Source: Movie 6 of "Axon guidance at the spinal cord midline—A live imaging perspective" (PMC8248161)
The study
The authors culture intact spinal cords from chicken embryos (dissected at stage HH22, one day after in ovo electroporation on one side) and film dI1 commissural axons navigating the floor plate, the intermediate target at the ventral midline.

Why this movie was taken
It follows one growth cone at the floor-plate exit site on the contralateral side. No gene is knocked down. dI1 neurons express membrane-bound (farnesylated) tdTomato from the Math1 enhancer, shown in inverted grey, so labelled axons are dark on a pale background. Single panel; each frame should be a maximum projection of a spinning-disk z-stack. Rostral is up. The dashed line, drawn only at the bottom, marks the floor-plate border; the floor plate appears to be on its left (inferred from the layout). Other labelled axons are also in view. The printed clock runs from 3.75 h to 6.50 h, 12 frames, about 15 min apart. Scale bar 10 µm. The caption mentions arrowheads and an arrow marking the axon of interest; they are not seen in the first or last frame. Movies 7 and 8 are similar, so the number is not fully certain.

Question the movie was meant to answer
What are the shape and behaviour of a single dI1 growth cone over time at the floor-plate exit site?

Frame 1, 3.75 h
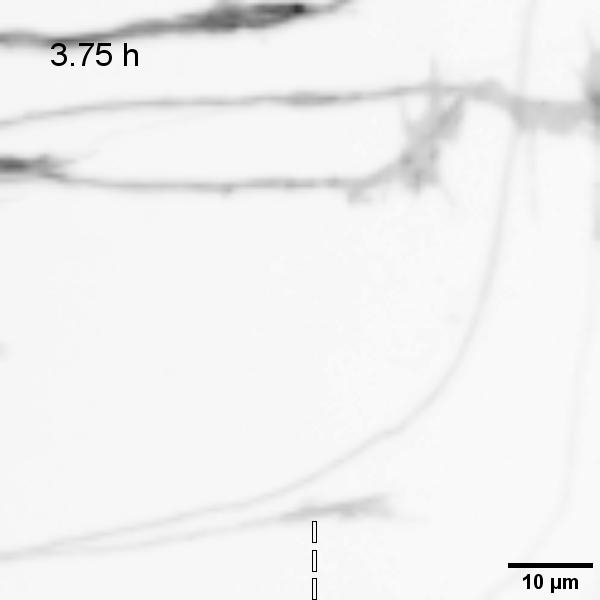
DI1 commissural neurons send their axons across the floor plate, then turn rostrally along its far border. In this and related systems, floor-plate contact changes the growth cone's receptors, so that an attractive midline becomes one to leave, while Shh and Wnt gradients guide the rostral turn. The growth cone reads these cues through actin-driven filopodia and lamellipodia, and microtubules then consolidate the chosen direction. Membrane-bound tdTomato outlines these protrusions but does not report the cues, receptors or cytoskeleton. With no gene knocked down, the movie asks how a normal growth cone changes shape as it chooses its path at the exit.

Axons here are at different stages of that choice. Near the drawn border, a slender, tapered growth cone is leaving the floor plate, its tip roughly 8 µm beyond the line, with little sideways spread; this streamlined form suggests it is still advancing straight. Farther rostral, another growth cone has splayed into a broad, branched structure with several filopodia, most of it reaching rostrally, probably as it explores or begins the turn. A thin axon beside them has already curved smoothly rostrally, showing that the route is open in this culture. Which growth cone the authors follow is not marked yet.

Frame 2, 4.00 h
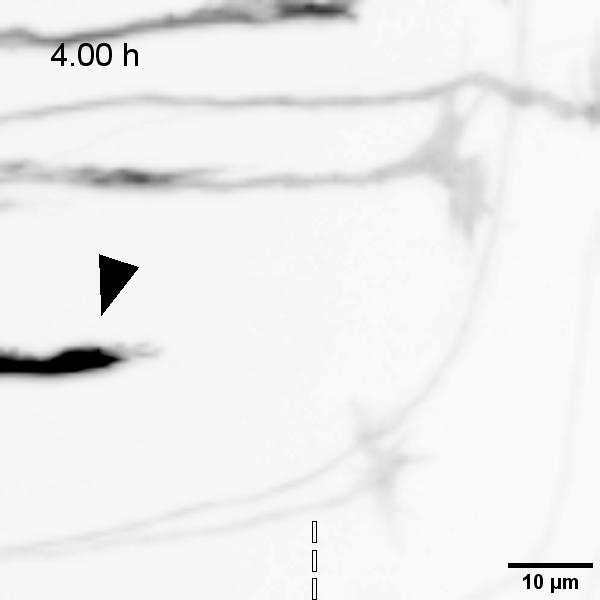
A strongly labelled dI1 growth cone, now marked by the arrowhead, is crossing the floor plate fast and straight. At 3.75 h only a faint trace lay near its path at the edge of view; now its compact, tapered body reaches about 14 µm further in, with short filopodia pointing ahead. That is at least roughly 55 µm/h, with the border still some 20 µm away. The narrow shape may reflect protrusion focused at the leading tip, but this projection hides depth: other dI1 cones filmed in 3D in this study are slim rostrocaudally yet extend protrusions dorsoventrally inside the floor plate, so this cone may be wider than it looks.

The two growth cones beyond the border behave differently. The slender one has splayed into a star, with filopodia reaching rostrally, caudally and forward, but its tip has gained little lateral distance, so it has switched from advance to exploration. The more rostral cone, which I read as perhaps starting its turn, now has a large caudal lobe as well, so it is still sampling both directions. Spreading after exit fits local cue reading, although the cues themselves are not visible.

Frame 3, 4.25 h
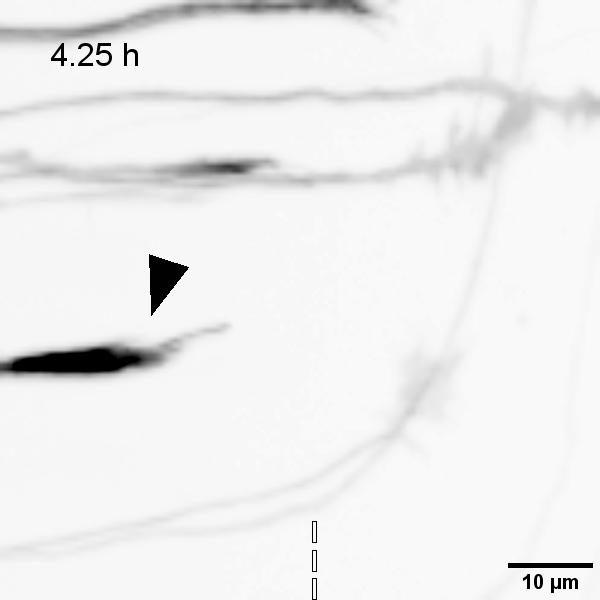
The marked growth cone has slowed but extended its sensing range. Its dense body gained only about 4 µm, far less than in the previous interval, while a single filopodium now reaches some 8 µm ahead, angled rostrally, to within about 10 µm of the border. The rear of the cone has come into view, and the body is a spindle on a thinner axon, so membrane is concentrated in the cone. One filopodium's angle does not amount to a turn. A neighbouring cone in the floor plate moved about 11 µm along another axon, so the slowing is not general.

Beyond the border, both exploring cones have moved rostrally. The star-shaped cone advanced about 10 µm and lies along the previously turned axon, perhaps using it as an adhesive track, though shared guidance cues could give the same path. The more rostral cone has lost its caudal lobe and pushed rostrally and outward, leaving fine spikes behind, probably as caudal protrusions were withdrawn and the opposite side was stabilised. Both still carry protrusions on several sides, so neither has clearly finished exploring.

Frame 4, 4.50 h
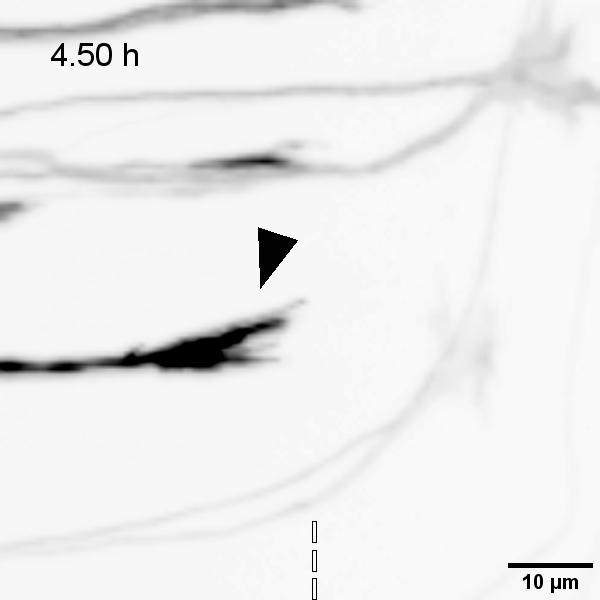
The marked growth cone has resumed its advance, and its leading protrusion has become a thick branch. The thickest part of its body moved about 12 µm, and the branch reaches well ahead of it, slanting rostrally in line with the earlier filopodium. Most of the branch lies beyond that filopodium's old tip, so the cone has probably both filled the filopodium and extended it in the same direction, with actin assembly followed by microtubule entry, though neither is labelled. Finer filopodia still point straight ahead, so the cone is widening its search as its leading tip comes within about 1 µm of the border. The rostral bias thus appears before exit, but the trailing axon is still straight and no turn is established.

Beyond the border, the most rostral cone gained roughly 8 µm and fanned out. Its axon lost its spikes and swung from a bent course to a straighter diagonal, suggesting that traction from the cone pulled a weakly attached shaft taut; tissue drift alone would not straighten only this stretch. The former star-shaped cone advanced while staying spread, but mostly outward: its densest edge now lies about 4 µm lateral to the turned axon, which makes that axon less likely to be a strict track.

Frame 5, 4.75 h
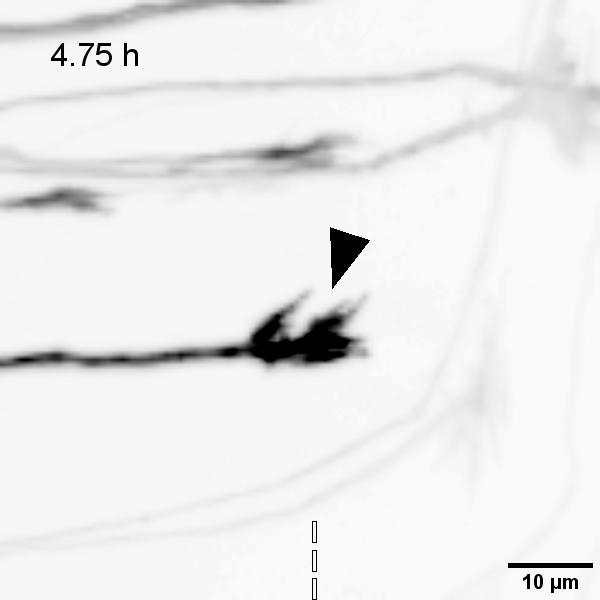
The marked growth cone is now crossing the floor-plate border, and it gets there by moving straight ahead rather than along its rostral branch. Its dense body gained about 13 µm and its outermost filopodia about 7 µm, putting the tips some 6 µm past the border while the rear is still inside. A rostral side lobe now sits almost where the earlier branch ended, so the cone probably flowed past a branch that stayed attached, though retraction and regrowth between frames could look the same. Other dI1 cones in this study split briefly inside the floor plate and then continue straight, and this may be a milder version. Both large protrusions point rostrally and the caudal side has only short bumps, so the bias persists without steering the axon yet.

Beyond the border, both cones still explore. The former star-shaped cone has shifted several micrometres caudally and remains lateral to the turned axon, again weakening the track idea, and the rostral cone has regained a caudal lobe.

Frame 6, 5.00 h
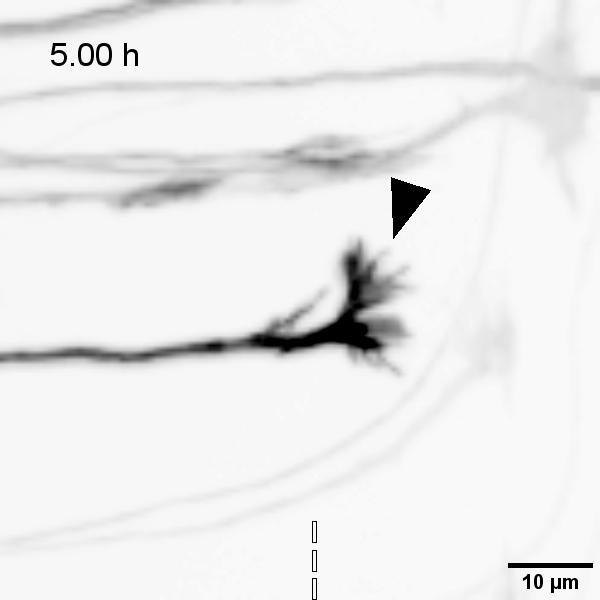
The marked growth cone has left the floor plate and switched from fast advance to broad, rostrally weighted exploration. Its dense front gained only about 3 to 5 µm, while its rostral lobe roughly doubled its reach to about 12 µm and splayed into filopodia joined by thin, veil-like membrane, probably lamellipodial. A second veil faces straight ahead and a filopodium points caudally, so other directions are still being tested. The cone's neck now tilts slightly rostrally, perhaps the start of a turn.

The older rostral branch stayed in place at the border but thinned to a filopodium, supporting the idea that the cone flowed past it and that its membrane is now being withdrawn.

A neighbour still inside the floor plate advanced about 14 µm, whereas another reaching the border gained less than half that and spread, so slowing seems tied to the exit site. Farther out, the former star-shaped cone moved about 6 µm rostrally, reversing its caudal shift, which was probably transient.

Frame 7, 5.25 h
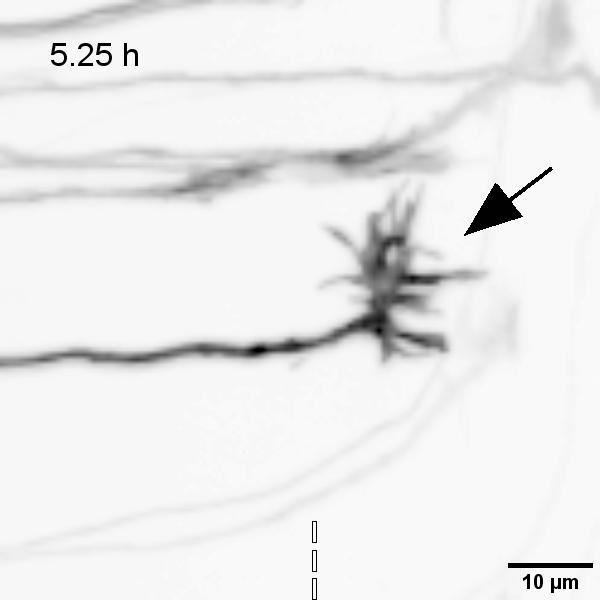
The marked growth cone has spread into a large, many-armed sensor just outside the floor plate, and its main body now lies rostral to its axon. Its compact core has dispersed into a paler lobe, about 21 µm from rostral to caudal tip versus roughly 16 µm before. Membrane may be spreading into a flatter cone, or a cone that was broad in depth may be turning its wide face into view: other dI1 cones filmed in 3D in this study reorient this way at exit, and this projection cannot separate the two. Rostral filopodia gained about 7 µm, and a thick protrusion reaches some 9 µm beyond the previous lateral limit. Yet filopodia also point caudally and back toward the border: the turn is beginning, but other directions are still being sampled.

The axon's neck now slants clearly rostrally, supporting the slight tilt at 5.00 h, probably through traction from the lobe. The old branch at the border is gone, consistent with withdrawal.

The neighbour inside the floor plate keeps moving, by several micrometres. The farthest rostral cone has lost its caudal lobe again, its caudal edge drawing back by roughly 7 µm, so caudal probing after exit can be reversible; its front is out of view.

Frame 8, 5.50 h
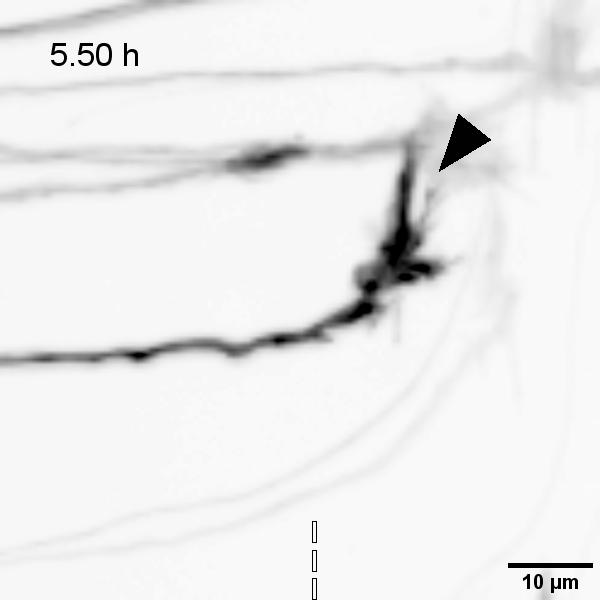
The marked growth cone has gone from sampling many directions to committing to the rostral one. Most of its arms have been lost or shortened, while a single thick rostral process, about 12 µm long, now leads, its tip roughly 5 µm beyond the previous rostral limit. The backward-pointing filopodia and the thick caudal arm are gone, leaving one faint caudal thread, and the lateral protrusion has shortened by several micrometres. Labelled membrane is again concentrated in a compact core, so the flattened cone has probably contracted and fed the winning process, with microtubules perhaps entering it.

The distal axon now bends rostrally with the cone, so the turn involves the shaft as well as its protrusions. The rostral tip meets a neighbour's axon in projection; contact could stabilise it, but the rostral bias came first.

That neighbour's own cone has moved outward and spread into a pale fan. The next cone inside the floor plate advanced about 5 µm, still compact as it nears the border, so here too broad spreading follows exit.

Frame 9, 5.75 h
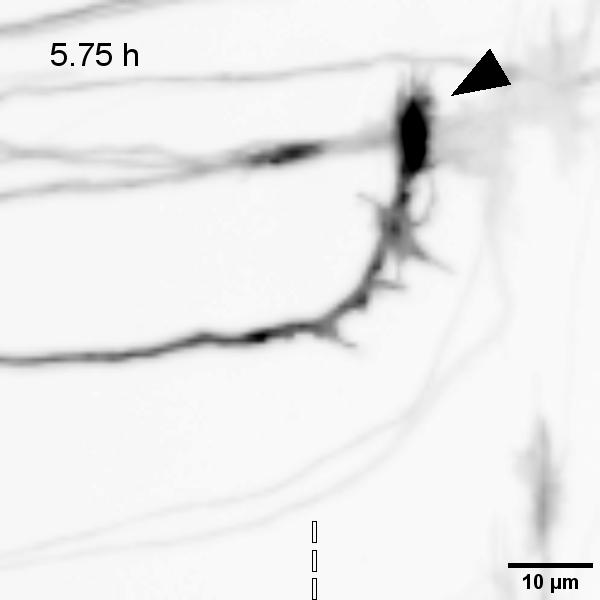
The marked growth cone has completed its rostral turn and regained a streamlined, advancing form. Its dense body, now a spindle about 9 µm long, moved roughly 14 µm into the space held by the leading process, and a brush of short filopodia reaches about 9 µm beyond the old rostral tip. This supports the idea that the process was the chosen path and was filled by the cone's contents, probably helped by microtubule entry and actomyosin contraction.

A paler, star-shaped swelling with lateral and caudal filopodia remains on the new shaft, probably leftover exploratory membrane awaiting withdrawal. The axon behind it now forms a smoother arc, consistent with forward traction. The cone has passed the neighbour's axon without following it, so that axon is not acting as its track.

The next cone in the floor plate gained only about 2 µm as its tip reached the border, again placing slowing at exit. Farther lateral, an elongated cone travels rostrally by over 10 µm, so a slim shape accompanies advance after turning too.

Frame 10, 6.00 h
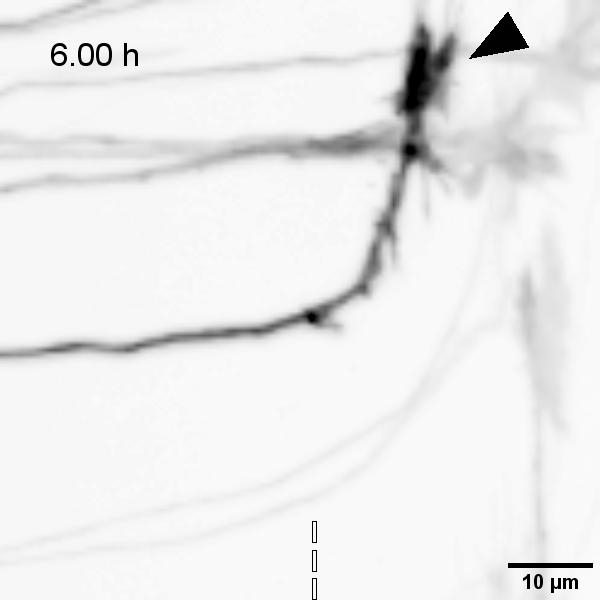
The turned growth cone keeps growing rostrally while the path behind it is tidied into axon. Its dense body advanced about 7 µm, roughly half the previous gain, and its front has forked into a main prong and a shorter lateral one joined by pale membrane. The streamlined form at 5.75 h was therefore brief: the cone still searches, but now mostly within the rostral direction.

The star-shaped swelling on the shaft has shrunk to a few spikes, supporting its reading as exploratory membrane awaiting withdrawal. A dense node with lateral and caudal filopodia now sits just behind the cone, near its former rear and where it crosses the neighbour's axon in projection, so new leftovers probably form as the body moves on. The bend has shifted by about 1 to 2 µm toward its inner side, and its smooth arc has become straighter stretches meeting at a kink some 6 µm outside the border. Pull from the cone on a shaft still attached near that kink would explain this, although nearby axons also drifted slightly rostrally.

The next cone has crossed the border, its densest part moving about 7 µm and becoming paler and longer, probably as it begins to flatten. Farther lateral, the elongated cone ran some 18 µm rostrally, trailing a thin axon, again linking slimness with fast growth.

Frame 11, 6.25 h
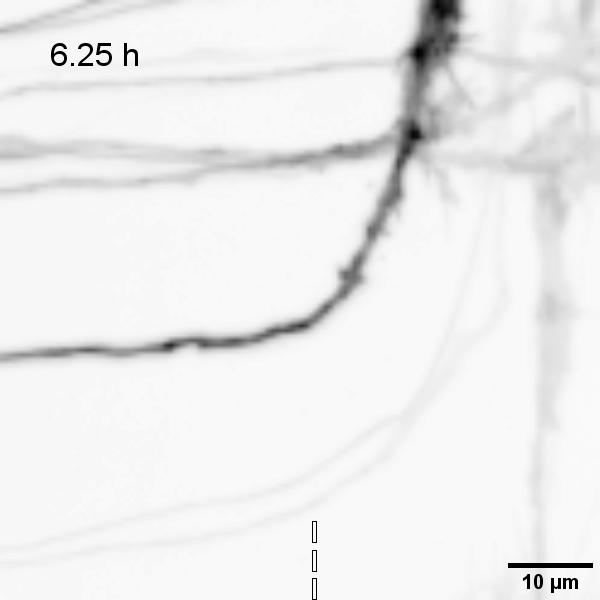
The turned growth cone keeps advancing rostrally, and the axon behind it takes a straighter course. The rear of its dense body moved about 6 µm; its front has left the view, so its tip shape and speed can no longer be judged. The shaft has cut its corner further: the sharp kink just outside the border is gone, and that stretch has moved by up to about 2 µm toward the inside of the bend. The part inside the floor plate shifted slightly the other way, so the whole tissue did not simply drift. The dense, spiky node at the border is also gone. Release of local attachments under the cone's traction would explain both changes, though force is not measured here.

The turn itself holds. A node with paler lateral and caudal filopodia persists behind the cone, and small spikes dot the shaft, so cleanup is incomplete.

The neighbour leaving the floor plate has become longer and thinner up to the marked axon. A pale veil just beyond the crossing may be its spreading front, though overlap leaves this uncertain.

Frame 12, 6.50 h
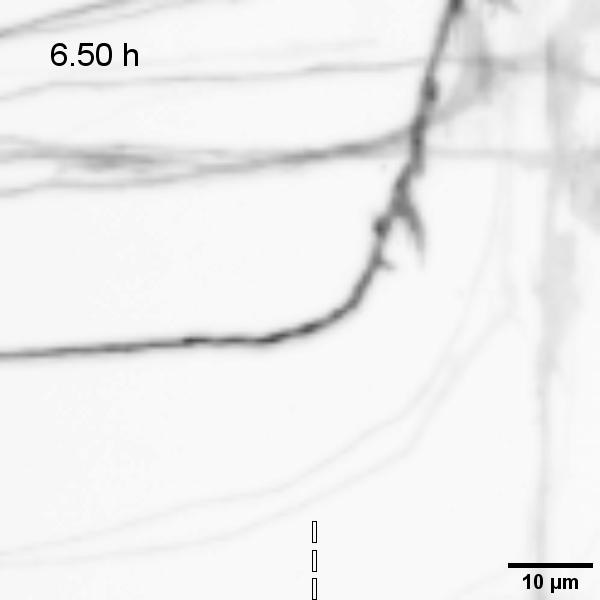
The turned growth cone has continued rostrally almost out of view, converting its former path into axon. The stretch its dense body filled is now a thin shaft, so the rear advanced by at least 6 µm, and the dark node behind it has dispersed. The new shaft is not yet quiet: a thick, forked protrusion now points caudally for about 7 µm where there were only small spikes. It could be new outgrowth or leftover membrane drawn out behind the cone, but it does not alter the turn.

The bend has moved back outward by roughly 2 µm, although the shaft inside the floor plate is straighter. The inward shift of the last two intervals has thus largely reversed, so tension and attachment probably fluctuate along the axon instead of tightening steadily.

The neighbour's axon now curves rostrally beyond the crossing into a broad, pale fan, supporting the veil as its spreading front. It appears to be starting the same sequence: slim crossing, spreading at exit, then rostral turning.

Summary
DI1 growth cones cross the floor plate, then turn rostrally beyond its border. Receptor changes and Shh and Wnt gradients are known from other work to guide these choices (in rodents, Shh signalling lowers Shisa2 and so raises surface Frizzled3 [PMC5779225]); tdTomato shows only the membrane response. From 4.00 to 4.50 h, the marked cone moved through the floor plate as a compact, tapered body in this view, advancing unevenly and extending a rostrally slanted branch before exit. It crossed the border at 4.75 h by moving straight ahead, probably flowing past that branch. At 5.00 and 5.25 h its advance slowed and it spread into a many-armed cone, weighted rostrally but still sampling other directions. By 5.50 h most arms had been lost or shortened and one thick rostral process led. The body moved into that process by 5.75 h, completing the turn, and grew rostrally until its front left view by 6.25 h. Behind it, the bend shifted inward and back by about 2 µm, and at 6.50 h the curved axon still bore side protrusions. Neighbours often, but not always, paired slim shape with fast advance and broad shape with exploration.

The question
For this one cone, the movie answers clearly in the rostrocaudal plane. Its shape follows its behaviour: tapered with forward filopodia while crossing (4.00 to 4.50 h), broad with filopodia and veil-like membrane at exit (5.00 and 5.25 h), one dominant rostral process during commitment (5.50 h), and a compact spindle after turning (5.75 h). Exploration to turn took roughly 45 minutes. Three-dimensional movies from the same study show other dI1 cones extended dorsoventrally inside the floor plate and longitudinally after exit, so the widening seen here may be partly a reorientation; projection hides this. The answer is also partial for generality and mechanism: one cone is followed closely, although cones in two companion movies also widen at exit before turning rostrally. Neighbours are fainter and overlap, 15-minute intervals miss filopodial dynamics, cues and cytoskeleton are unlabelled, and the front is lost by 6.25 h.

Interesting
First, large protrusions favoured the rostral side before exit (4.50 and 4.75 h), so the cone may already sense rostrocaudal cues inside the floor plate. I am sure of the bias in this cone, less of its meaning: in a companion movie another normal cone spread caudally and then split both ways after exit, yet turned rostrally. Early bias may therefore not be required. Faster 3D imaging of many cones, with Shh or Wnt signalling blocked, would test it.

Second, the marked axon turned within about 10 µm of the border, while fainter axons arc rostrally farther laterally, and it crossed a neighbour's axon without following it. Turning may therefore not require a shared track. The different positions are clear, but depth could explain the crossing. Sparse two-colour labelling in 3D, or ablating earlier axons, would help.

Third, the new shaft kept making or retaining side protrusions, including a caudal fork at 6.50 h. These could be unfinished withdrawal or early branches; I am unsure which. Longer imaging with actin and microtubule reporters could separate them.

